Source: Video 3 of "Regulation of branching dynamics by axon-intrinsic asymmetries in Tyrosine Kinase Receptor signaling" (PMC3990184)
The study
The authors ask how the number of axon branches is controlled in the developing Drosophila brain, and what the Epidermal Growth Factor Receptor (EGFR) does in it. They use fixed brains, live imaging of explanted pupal brains, and primary neurons cultured from embryos.

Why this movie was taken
It is one of three movies with the same caption, used to look at the receptor in living cultured neurons. Primary Drosophila neurons, prepared from stage 11 embryos and grown for 4 days, express EGFR tagged with GFP at its C-terminal end (UAS-EGFR-GFP, driven by elav-Gal4). No drug or mutant receptor is mentioned for this movie. There is a single panel in greyscale; the only signal is EGFR-GFP, so brighter means more tagged receptor, and cell outlines are visible only through it. According to the methods, live imaging of primary neurons used a DeltaVision microscope with a 100x objective. Images were collected every 4 s (76 frames). No clock or scale bar is shown, and the scale is not given.

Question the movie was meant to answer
Where is the tagged EGFR in the axon and its branches and filopodia, and does its distribution stay the same or change over time?

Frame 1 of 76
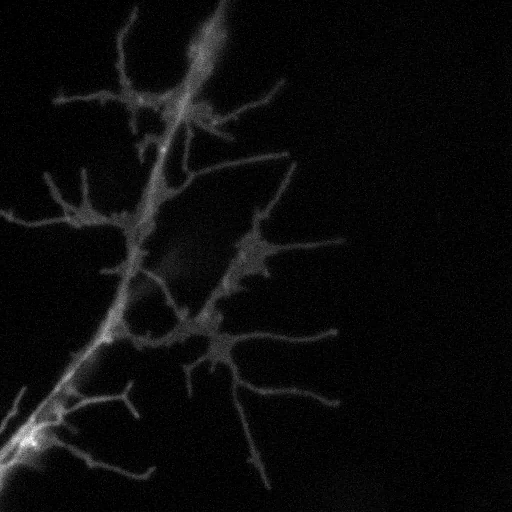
This cultured neuron has built an axon shaft with side branches, flattened, web-like expansions at several branch points, and many thin filopodia. In neurons generally, microtubules support the shaft and carry vesicles along it, while filopodia are actin bundles wrapped in membrane that extend and retract within seconds to minutes; a few are stabilised and become branches. EGFR is a transmembrane receptor tyrosine kinase. In other cells, ligand binding activates it, signalling can reach the actin cytoskeleton, and endocytosis and recycling shift the receptor between surface and internal membranes. The movie asks whether the receptor stays evenly spread through such an arbor or becomes locally enriched as the filopodia move.

At the start, EGFR-GFP reaches every visible compartment: the shaft, the side branch with its two expansions, and the filopodia out to their tips. The shaft is brightest, especially at a basal swelling where several processes arise, while most filopodia are fainter and fairly even, without a strongly enriched tip. Part of this difference probably reflects more membrane and transport vesicles in a thicker process, so brightness is not receptor density. A few small bright spots on the shaft may be vesicles or membrane folds. GFP reports receptor location, not activation, and one frame cannot show which filopodia are growing.

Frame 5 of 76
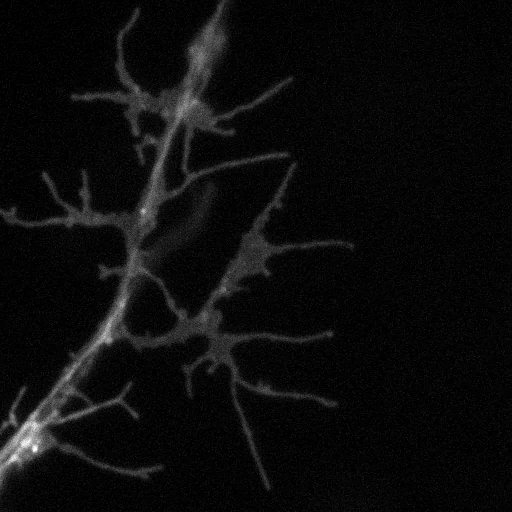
Over these 16 seconds, the neuron moves EGFR-GFP in discrete packets while its filopodia keep reshaping. One small receptor-rich spot stays nearly still at first, then travels down the shaft toward the basal swelling, covering most of its path in the last two intervals. A second, dimmer spot in the side branch's upper expansion drifts toward the branch base, so the side branch carries packets too. Pause and run favour a transport vesicle over the membrane fold I allowed for earlier, probably motor-driven on microtubules; whether it is an endosome or newly made cargo is unknown. Another bright spot has gathered in the basal swelling.

Filopodia behave independently: one near the top of the shaft shortens steadily, while its neighbour across the shaft and a process from the side branch lengthen slightly. Opposite changes within one arbor point to local control of actin assembly and retraction. A blurred process beside the mid-shaft sweeps about, probably a filopodium free of the substrate. The receptor still fills the filopodia, with no lasting enrichment marking those that extend.

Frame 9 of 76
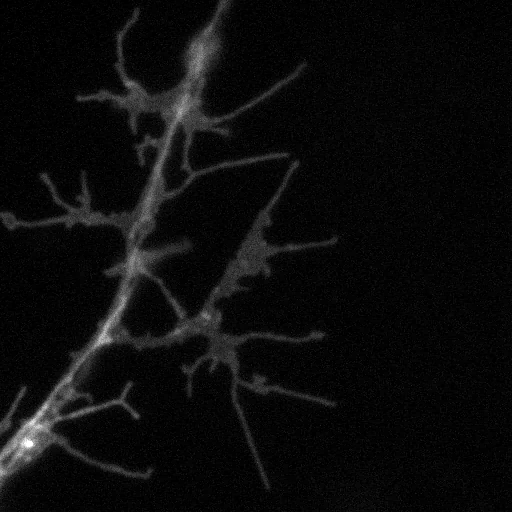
The neuron keeps its shaft and main branch in place while remodelling filopodia one by one. Over these 16 seconds, one filopodium near the top of the shaft extends steadily, while two on the side branch and one near the basal swelling shorten. The basal one loses its small terminal fork, and a shortening side-branch filopodium ends in a slight bulb, probably membrane gathering as its actin core shrinks. A short process beside the lower shaft seems to let go of a forked neighbour and curl back. The sweeping mid-shaft process swings down into focus, supporting my guess that it is unattached.

The EGFR-GFP spot on the shaft moves basally in one interval, stays nearly still for about 8 seconds, then is no longer distinguishable; it may have left focus or dispersed. In the basal swelling, two spots become one brighter spot, consistent with endosomes fusing or simply overlapping. Receptor redistribution is thus clearest in these spots, with extending and shortening filopodia similarly labelled.

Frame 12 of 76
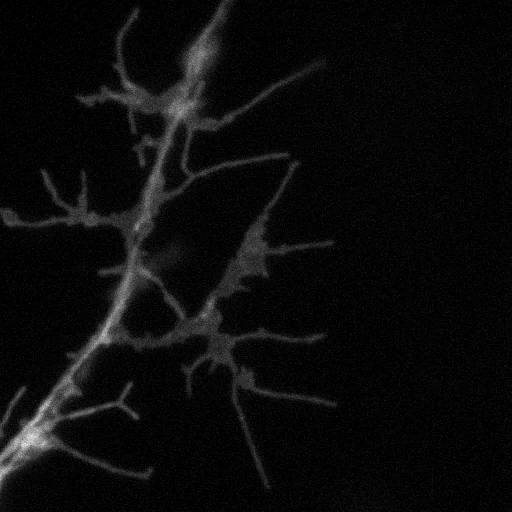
The neuron keeps trafficking EGFR-GFP in packets while it remodels individual filopodia. The bright spot in the basal swelling stays nearly in place for about 8 seconds, then disappears within the last 4, leaving only diffuse label. That is too abrupt for gradual receptor turnover or bleaching; the vesicle probably left focus or was carried away, although dispersal by fusion is possible. On the mid-shaft, another small spot brightens and probably travels basally in the last interval.

Near the top of the shaft, one filopodium keeps extending, its tip now blurring as if lifting off the substrate, while the short process sharing its base retracts. The short process beside the lower shaft, which had let go, shrinks to a stub. On a side-branch filopodium, a membrane swelling shifts toward the branch while the tip stays put, perhaps drawn back by retrograde actin flow. The growing filopodium shows no special receptor enrichment.

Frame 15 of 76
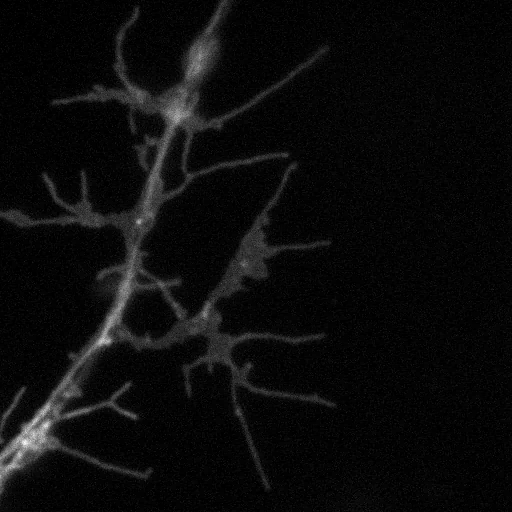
The neuron keeps EGFR-GFP moving through internal packets while its filopodia remodel separately. On the mid-shaft, a receptor-rich spot is sharp by 4 seconds and then nearly stays put, so it has paused or is docked rather than continuing basally. In the basal swelling, a bright spot returns at 8 seconds and becomes two dimmer spots 4 seconds later, so the earlier loss need not mean receptor destruction; vesicles entering focus, moving apart or splitting all fit. A faint spot also appears in the side branch's upper expansion.

Opposite the long upper filopodium, a process near the top of the shaft straightens and extends steadily. The long one mainly swings and refocuses, consistent with a free tip. On the forked basal filopodium, the junction slides toward the shaft while both tips hold, perhaps because two actin bundles unzip between adhesions. A small side-branch web collapses to a spike. No lasting EGFR enrichment marks the extending tip.

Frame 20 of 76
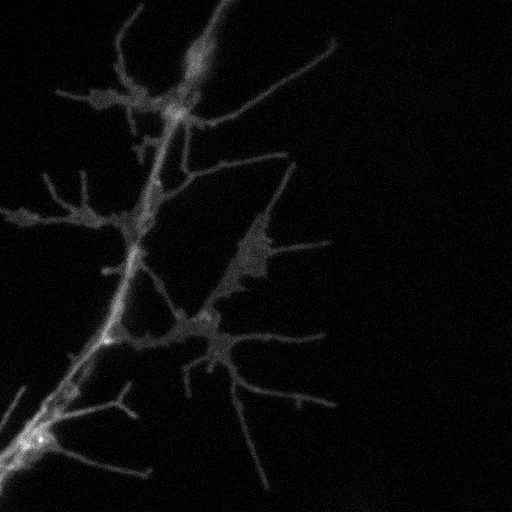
The neuron transports EGFR-GFP in both directions along its axon. After one more nearly still interval, the mid-shaft spot runs away from the basal swelling, opposite to earlier packets, and is dimmer by the end. Switching from pause to run fits motor-driven transport, perhaps kinesin and dynein working on the same microtubules, although the axon's polarity is not shown. The basal swelling keeps two receptor spots, one staying nearly put over the last 8 seconds, consistent with docked endosomes.

The process crossing the mid-shaft region holds for 8 seconds, then shortens to a stub and is gone within another 8, a fast withdrawal expected of an unattached filopodium. On the forked basal filopodium, the junction slides back outward while both tips hold, so the two bundles probably rezip and this is reversible remodelling. On the side branch, one short spur is absorbed while a new one emerges midway along a lower filopodium, with no bright EGFR spot marking its site.

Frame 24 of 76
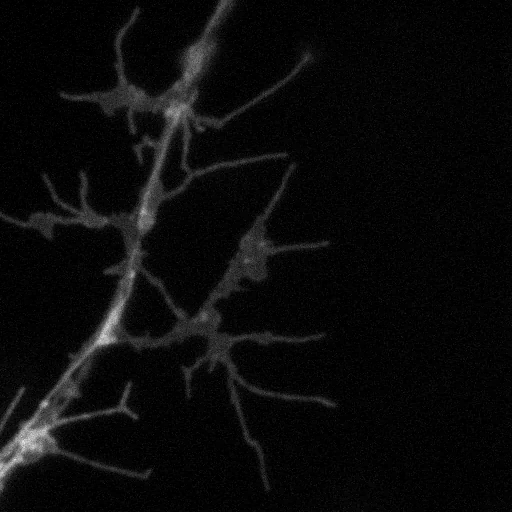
The neuron sends EGFR-GFP back and forth along its axon. The mid-shaft packet that had run away from the basal swelling is faint after 4 seconds, then a sharp spot lies nearer the swelling at 8, farther away again at 12, and nearer once more by 16. If these are one vesicle it reverses every few seconds, although two packets alternating in focus would look similar. In other preparations, vesicles carrying opposed dynein and kinesin motors run, pause and reverse in this way (PMC10662051). Receptor spots in the basal swelling shift and blur into its diffuse label, while a sharp one appears in the side branch's upper expansion.

The neuron also draws membrane inward. On the two processes opposite the side branch, web-like swellings slide toward the shaft, the upper one merging with its neighbour while its distal filopodium stays extended. This supports retrograde actin flow, although a membrane wave would look similar. The long upper filopodium shortens, mostly in the last 8 seconds, behind a blurred, probably unattached tip, and kinks near its base. The lowest side-branch filopodium bends midway around a tip that holds. The new spur on its neighbour vanishes within 8 seconds.

The shaft at the side-branch base is clearly brighter by the end. A loose process blurs beside it at 8 seconds, so overlapping membrane may contribute as well as vesicles.

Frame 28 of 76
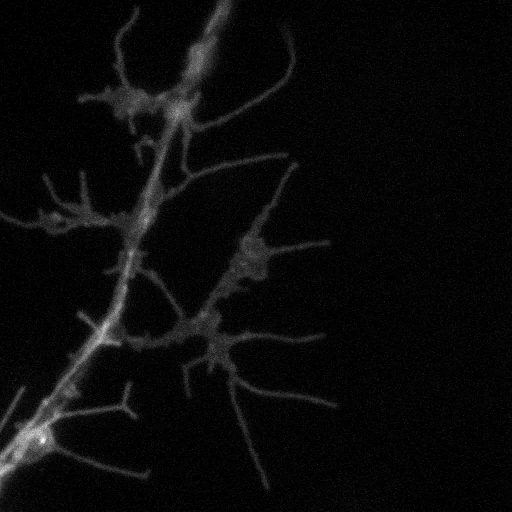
The neuron shows two processes at the side-branch base, where EGFR-GFP was bright. The label there peaks at about 4 seconds, roughly a quarter above its earlier level, and is back to that level by 12 to 16. On the side opposite the branch, a blur beside the shaft at 8 seconds sharpens into a short process by 12, which looks longer at 16. Loose filopodia were already blurring past this stretch of shaft, so this one may have swung into focus rather than newly grown. A thin spike also extends from the base along the branch side. Receptor brightening thus comes before both processes, but overlapping membrane could produce it, so it does not show that EGFR triggers protrusion.

On the mid-shaft, a small receptor-rich spot basal to the earlier packet stops by 12 seconds and then holds.

The long upper filopodium loses its basal kink, then its distal part curls abruptly between 8 and 12 seconds, as a free tip would; in other cells, twisting of the actin core also bends and coils filopodia (PMC8960877). Its visible length recovers, so its earlier shortening was probably partly a tilt out of focus. The lowest side-branch filopodium straightens within 4 seconds around a fixed tip, supporting adhesion under tension. The distal filopodium of the upper opposite process retracts. A sharp EGFR-GFP spot reappears in the basal swelling.

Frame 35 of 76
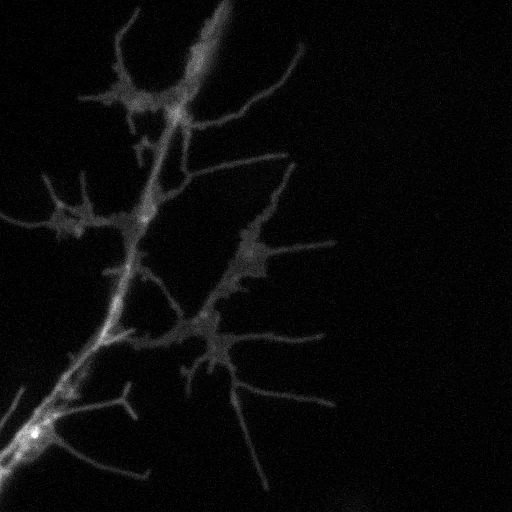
The neuron keeps one of the two processes at the side-branch base. The one opposite the branch blurs within 4 seconds, swings basally to lie along the shaft by 8 to 12, and is no longer sharp after that. Faint blur still passes beside the shaft from about 16 seconds, so it probably lifted out of focus rather than retracted, as a loose filopodium would. The base brightens a second time at 20 seconds, by about a fifth, then the spike on the branch side lengthens in the last 4. The loose process blurs beside the base at that moment too, so overlap remains an alternative to receptor arriving before growth.

In the basal swelling, one receptor-rich spot persists throughout and is brightest at the end. It wanders within a small area, so this vesicle is probably confined or tethered; added cargo or better focus could explain the brightening.

On the lower process opposite the branch, the web again slides toward the shaft while its filopodial tips hold, consistent with continuing retrograde flow. A spur near the tip of an upper side-branch filopodium appears and vanishes within about 12 seconds, while another forms at the bend of the short lower filopodium and lasts. The long upper filopodium uncurls and turns wavy, supporting a free tip.

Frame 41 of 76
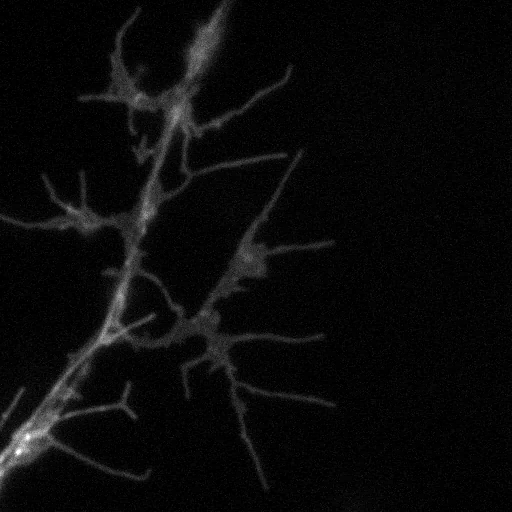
The neuron adds length to the surviving spike beside the side-branch base: most growth comes in the first 8 to 12 seconds, then the tip nearly stops and the base splays open. Its filopodial actin probably assembled in a burst, then stalled. Here too, no receptor-rich tip marks growth. The topmost side-branch filopodium extends more slowly and straightens.

In the basal swelling, the EGFR-GFP spot I called docked drifts basally and dims, so any docking was temporary. A second spot becomes distinct at 16 seconds, and the lower one shifts basally again in the last interval. Arrival or refocusing explains the second spot as well as splitting does.

On the lower process opposite the branch, the web gathers shaftward while its filopodial tips hold, again fitting retrograde flow. The long upper filopodium hooks at its free tip, then shortens. The spur at the bend of the short lower filopodium is absorbed, so its earlier persistence did not yield a branch.

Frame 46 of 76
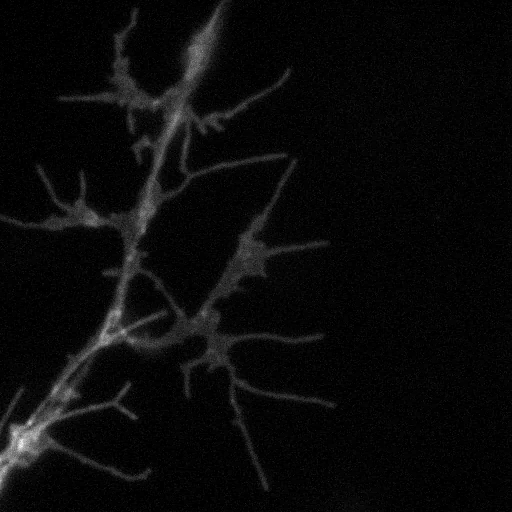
The neuron briefly shows another process at the EGFR-GFP-rich side-branch base. It appears at almost full length within 4 seconds, arches and blurs in the next interval, then leaves only faint haze. That is probably too abrupt for growth by actin assembly, so a loose filopodium most likely swung through focus. The attached spike beside it resumes slow extension, so its earlier stall was only a pause.

Elsewhere, filopodia change direction independently. The topmost side-branch filopodium now shortens over the last 12 seconds, while one on the upper process opposite the branch extends, mostly in the last 8. On the basal fork, the junction slides shaftward again between fixed tips, supporting reversible unzipping. Small spurs sprout near the base of the long upper filopodium.

In the basal swelling, the two receptor spots blur, vary in brightness and give way to a broader bright patch as the edge bulges. Vesicle movement, focus or folding membrane could all contribute, so this does not establish fusion. Extending tips still lack special EGFR enrichment.

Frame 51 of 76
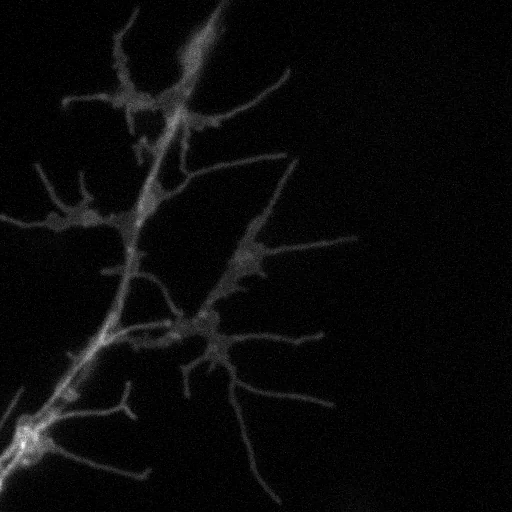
The neuron now extends three filopodia on and beside the side branch. The one on the upper expansion grows steadily, slowing in the last interval. The lowest filopodium lengthens outward too, so the tip I thought adherent is not permanently anchored. The spike beside the branch base bends toward the branch by 8 seconds and ends close beside it. In that same frame a small EGFR-GFP spot appears nearby on the branch; it then stays, and the spike tip looks slightly brighter at the end. The spot lies beside the spike tip rather than on it, so a vesicle or local membrane fold in the branch fits better than overlap, but one coincidence does not show that the spike recruited it, and true contact is unproven. The other two growing tips remain unenriched.

The thin process bridging shaft and side branch bows out while its branch end stays nearly put, probably because tension relaxes. Spurs near the base of the long upper filopodium are absorbed into a small web. The basal fork's junction moves outward again, supporting reversible zipping.

In the basal swelling, distinct receptor spots re-emerge, first near its edge, then two together, which weakens fusion as the explanation for the earlier broad patch.

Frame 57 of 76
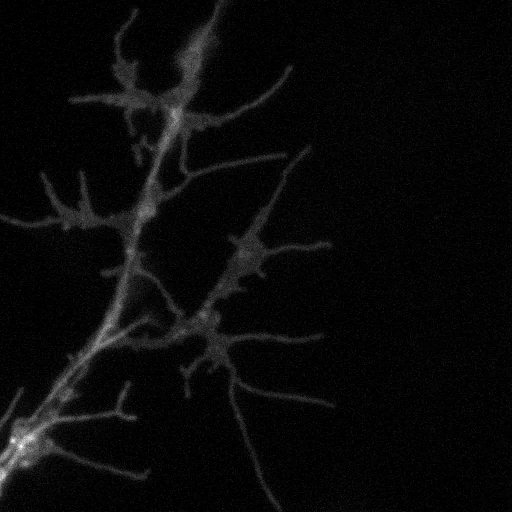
The neuron fails to hold the possible meeting between its spike and the side branch. The spike tip hovers near the branch, arches down against it at 12 seconds, then folds back toward the shaft within 4 seconds. It then looks shorter, partly because its end blurs out of focus. Any contact was therefore brief, and the spike behaves like a free filopodium. The small EGFR-GFP spot stays on the branch as the spike swings away, so it was probably a vesicle or membrane fold there.

Filopodia on the side branch change separately. The recently growing one on the upper expansion retracts, mostly in the last 8 seconds, while the topmost one extends from about 12 seconds through a thin, evenly labelled tip. The lowest lengthens again only at the end.

Opposite the branch, the lower process's web gathers shaftward between extended filopodia, and on the upper process a swelling slides down the ascending filopodium the same way, while the neighbouring distal filopodium flicks up and back at its free end. The basal fork's junction also slides inward between nearly fixed tips, again fitting retrograde flow and unzipping. In the basal swelling, receptor spots keep rearranging, ending as two bright ones.

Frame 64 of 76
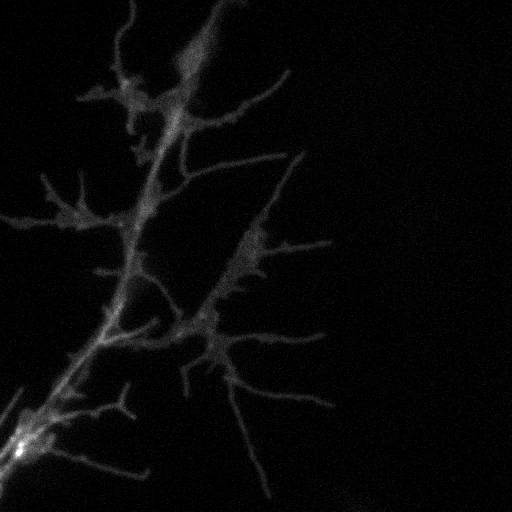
The neuron spreads small membrane bumps along filopodia across much of the arbor, most clearly over the last 12 seconds: on the side branch, both basal processes and those opposite the branch. Swelling was about as widespread once before, when webs slid inward at around 80 to 95 seconds, so this may be a recurring shared shift, perhaps in membrane tension or actin flow, on top of local control. The bumps carry EGFR-GFP faintly, as expected if they hold extra membrane.

The spike lies down along the side branch a second time at 12 to 16 seconds, then lifts away within 4, so these meetings look transient rather than adhesive. The basal fork's junction snaps outward within 4 seconds at about 12, much faster than it slid in. The lowest side-branch filopodium retracts in the second half, undoing its recent growth. On the upper process opposite the branch, the ascending filopodium extends as the web at its base gathers shaftward, and a receptor-rich spot appears in that web.

In the basal swelling, receptor spots merge visually, separate, then form one very bright elongated patch, probably clustered vesicles. The spot in the side branch's upper expansion fades into even label. Filopodial tips remain unenriched.

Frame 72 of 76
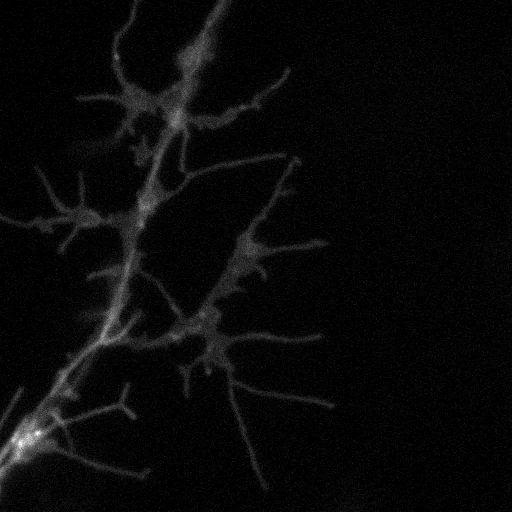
The neuron moves an EGFR-GFP packet outward into a filopodium, the clearest case so far. The receptor-rich spot at the base of the ascending filopodium, on the upper process opposite the branch, barely moves at first, then advances along it, mostly around 12 to 20 seconds, and nearly stops well short of the tip. This runs against the usual shaftward drift, so a motor-carried vesicle is likely, although a travelling membrane fold is possible.

The spike lies along the side branch a third time, now for about 12 seconds, before lifting off shorter. The meeting lasts longer but still fails, and the added brightness is probably overlap. The basal fork's junction slides inward over 16 seconds, then snaps back within 4, so again rezipping is faster than unzipping. Its filopodium and several opposite the branch lose their bumps, so that membrane surge was temporary.

A new filopodium emerges from the lower opposite process by about 8 seconds and keeps lengthening; one on the upper process lengthens, then blurs away. In the basal swelling, the bright patch breaks into separate spots, supporting clustering rather than fusion.

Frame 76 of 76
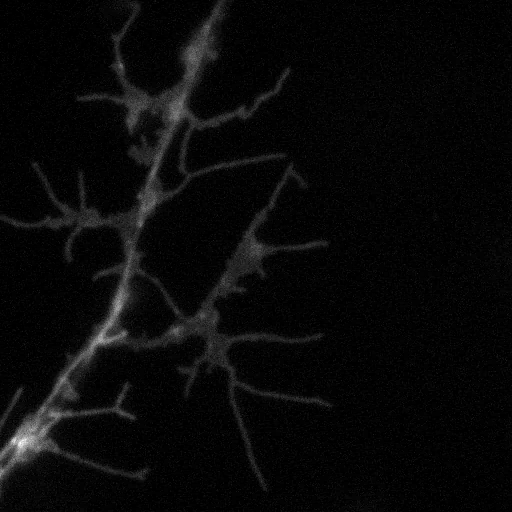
The neuron ends the movie still drawing membrane shaftward and carrying EGFR-GFP in mobile spots. The spot on the ascending filopodium of the upper opposite process now creeps back toward its base over 16 seconds. Its return is steady, similar in pace to the membrane swelling sliding inward on the long upper filopodium across the shaft, and roughly ten times slower than the fastest packet on the shaft early in the movie. That fits retrograde flow, which other work has linked to EGFR and bound virus movement along cell protrusions (PMC2518865). Its faster outward move still needs another explanation, motor or membrane wave. A swelling on the lower opposite process also slides inward.

The spike at the side-branch base shortens progressively as it bends toward the branch, while the persistent EGFR-GFP spot farther along the branch brightens by about half, although the spike no longer reaches it. The thin process crossing the basal fork disappears within 8 seconds, whether by retraction or loss of focus. The topmost side-branch filopodium turns its terminal hook into a longer spur without local receptor enrichment, while a small spur below it is absorbed. Spots in the basal swelling keep rearranging. Receptor distribution is therefore dynamic throughout, but this movie establishes neither its activation nor a rule linking enrichment to branch survival.

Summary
The neuron keeps a stable scaffold while its membrane and filopodia turn over around it. Over 300 s the shaft, side branch and most filopodial bases persist. Individual filopodia extend or retract independently: the long upper one lengthens by 56 s and later shortens, and the lowest side-branch filopodium is longer at 200 s but back near its starting length by 300 s. Actin assembly and retraction, known to drive filopodia elsewhere, are probably controlled locally. Web-like membrane swellings repeatedly slide toward the shaft, consistent with retrograde actin flow. Several loose filopodia swing in and out of focus.

EGFR-GFP fills all these compartments, and some of it moves in spots. One runs toward the basal swelling by 16 s, while another pauses mid-shaft (56 s), runs the opposite way by 76 s and apparently turns back by 92 s, probably as motor-driven vesicles. Another moves out along a filopodium opposite the branch (264–280 s), then creeps back at about the pace of nearby swellings. Spots in the basal swelling gather, separate and re-form throughout. At the side-branch base, label rises by about a quarter around 92–96 s and a spike is visible by 108 s. It survives to 300 s but shortens, without becoming a visible long branch.

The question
The movie answers partly. Tagged EGFR occupies the shaft, side branch, webs and filopodia out to their tips at every time point, and is brightest in the shaft and basal swelling (frames 1, 15, 35, 51, 76). Its broad pattern is stable, apart from slow overall dimming, but its local distribution changes within seconds: shaft spots move and reverse (frames 1–5, 15–25), basal spots rearrange (frames 35, 51, 76), and one spot travels within a filopodium (frames 67–76). Extending tips show no lasting enrichment: in 13 measurements from six filopodia, tips carried 0.8 to 1.2 times the mid-filopodium label. In one of the sister movies, some filopodia hold much brighter patches than their neighbours, so the evenness here may not be general. Without a membrane marker, thickness, focus and true receptor density cannot be separated. The movie does not show receptor activation, surface versus internal receptor, or any effect on branch fate.

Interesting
1. Receptor may change where a spike meets or leaves a branch. The side-branch base brightens around 96 s and again at 128 s, before the spike appears and before it lengthens, but a loose process blurs past the base around both times and could add light. A separate spot appears on the branch at 188 s, in the frame where the spike tip arrives, and persists after the spike leaves. Confidence is low, with one site. Test: image EGFR-GFP with membrane and actin markers in many neurons, and repeat with signalling-dead receptor.

2. The basal fork's junction slides inward and outward while its tips stay nearly fixed (56, 76, 180, 284 s), and snaps back within 4 s twice (236 and 272 s). Two actin bundles may unzip and rezip between adhesions, setting branch angle without tip growth. The movement is clear; the mechanism is moderately likely. Test: image actin and adhesion markers, and reduce bundling proteins such as fascin.

3. Small membrane bumps appear on many filopodia together around 240–252 s, then fade on several by 284 s; swelling was similarly widespread around 80–95 s. A shared change in membrane tension or actin flow could cause this. Confidence is low. Test: use a membrane-tension probe, mild osmotic shifts and a second membrane marker.

